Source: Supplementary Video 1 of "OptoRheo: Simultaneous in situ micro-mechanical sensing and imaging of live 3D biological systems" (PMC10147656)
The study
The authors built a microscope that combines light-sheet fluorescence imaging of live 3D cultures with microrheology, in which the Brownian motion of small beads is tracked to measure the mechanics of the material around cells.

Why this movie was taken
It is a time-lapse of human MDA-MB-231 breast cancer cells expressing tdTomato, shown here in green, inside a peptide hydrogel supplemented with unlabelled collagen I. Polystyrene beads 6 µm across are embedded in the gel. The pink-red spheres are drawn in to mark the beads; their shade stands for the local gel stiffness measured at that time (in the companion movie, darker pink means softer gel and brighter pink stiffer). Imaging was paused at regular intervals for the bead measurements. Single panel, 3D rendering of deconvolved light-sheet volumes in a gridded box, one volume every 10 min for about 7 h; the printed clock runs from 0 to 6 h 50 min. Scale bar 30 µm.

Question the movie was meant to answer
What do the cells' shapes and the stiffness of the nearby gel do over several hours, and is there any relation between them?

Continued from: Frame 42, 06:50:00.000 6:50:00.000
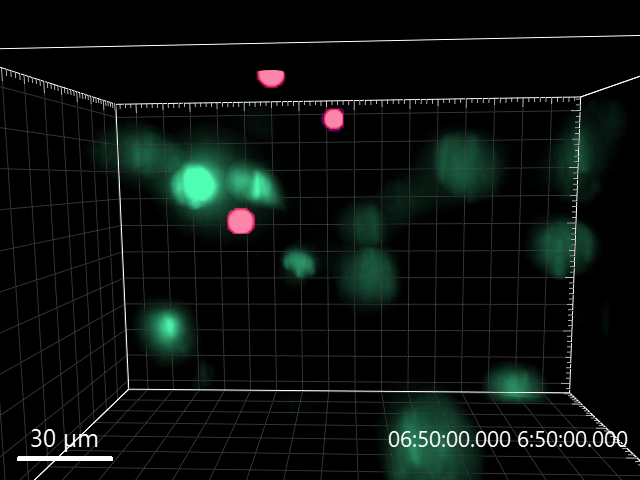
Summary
MDA-MB-231 cells grip collagen through integrins and change shape with actin and actomyosin; other work shows that they can tense or degrade their matrix. Here the main cell began elongated, about 30 µm long. By 2:00 it had a rounded rear body and a thin process reaching roughly 40 µm ahead. Faint links at 2:10 and 4:00 suggest one cell, though two closely paired cells are not fully excluded. Its leading end advanced about 25 µm by 4:30, at 5–6 µm per hour, while contents surged into the process at 2:40, left by 2:50 and returned by 3:40, probably under actomyosin pressure. The process swung toward the nearest bead at 3:50. The front then fell back about 28 µm between 4:30 and 6:00, three times faster than it had advanced, probably through loss of adhesion, and seemed to re-extend slightly by 6:40–6:50. The body moved little throughout. One rounded neighbour migrated roughly 30 µm away from the main cell between 1:00 and 4:00, then turned, covered about 20 µm more in an elongated form and rounded up by 5:50. A pale cell behind came to overlap the main cell's rear in projection by 5:30. The two farther beads darkened until 2:00 and brightened afterwards; the nearest darkened slowly until 4:00. All three then brightened to the same brightest shade by 5:50.

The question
Partly. The main cell's shape changes within 10–20 min, from elongated (0:00) to lobed (2:40), outstretched (3:50, 4:30), withdrawing (5:30) and compact with a short front (6:50). Gel near the nearest bead reads slightly softer as the process lengthens, then stiffer from 4:10, about half an hour before the front is lost at 4:40, and stiffest while the cell is compact. That order, softer gel with extension and stiffer gel with withdrawal, agrees with the authors' view that shape and rheology appear related. It is one sequence only. The farther beads began to brighten at 2:10–2:20, during extension, and the surges brought no matching change. The early shades change so evenly that they may be interpolated, and from 5:50 they sit at what is probably the display's ceiling, so the late re-extension cannot be tested. Near and far beads brighten together, so gel-wide stiffening or measurement drift fits as well as pulling by this cell; in collagen gels MDA-MB-231 cells mostly did not stiffen the matrix beyond cell-free controls [PMC7719046]. Three beads, shades without numbers and no cell-free control cannot establish cause.

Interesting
1. The main cell shuttles contents along its process while its body stays put (2:40–3:40). This could be pressure-driven probing, perhaps with the nucleus pressed through the waist, as nuclear pistoning drives blunt protrusions in some fibroblasts and cancer cells [PMC6158345]. In fibroblasts, non-migrating cells also pinch the matrix periodically on both sides of the nucleus [PMC9395190]. I am fairly confident of the redistribution, but not of its mechanism or cargo. Nuclear, membrane and myosin labels, faster imaging and blebbistatin would test it.

2. One neighbour migrates about 30 µm while rounded (1:00–4:00), then reverses, elongates while moving (5:00–5:30) and pauses once round (5:50). This could be a switch from amoeboid to protrusion-led migration; MDA-MB-231 cells can take a rounder, blebbing, persistently migrating form in dense collagen [PMC11327030]. I am moderately confident of the track, since part of its step at 2:00 is shared with other cells, but the mode is a guess. Tracking many cells against fixed fiducials, with ROCK, Arp2/3 or protease inhibitors, would separate the modes.

3. The isolated piece persists for over six hours, changes shape and compacts to about 8 µm by 6:10. It could be a nucleus-free fragment, a dying cell or a small living cell; protrusions torn from fibroblasts can stay motile on their own [PMC9395190]. I am confident that it persists, but not of its identity. DNA, membrane and caspase labels with finer depth sampling would distinguish these.

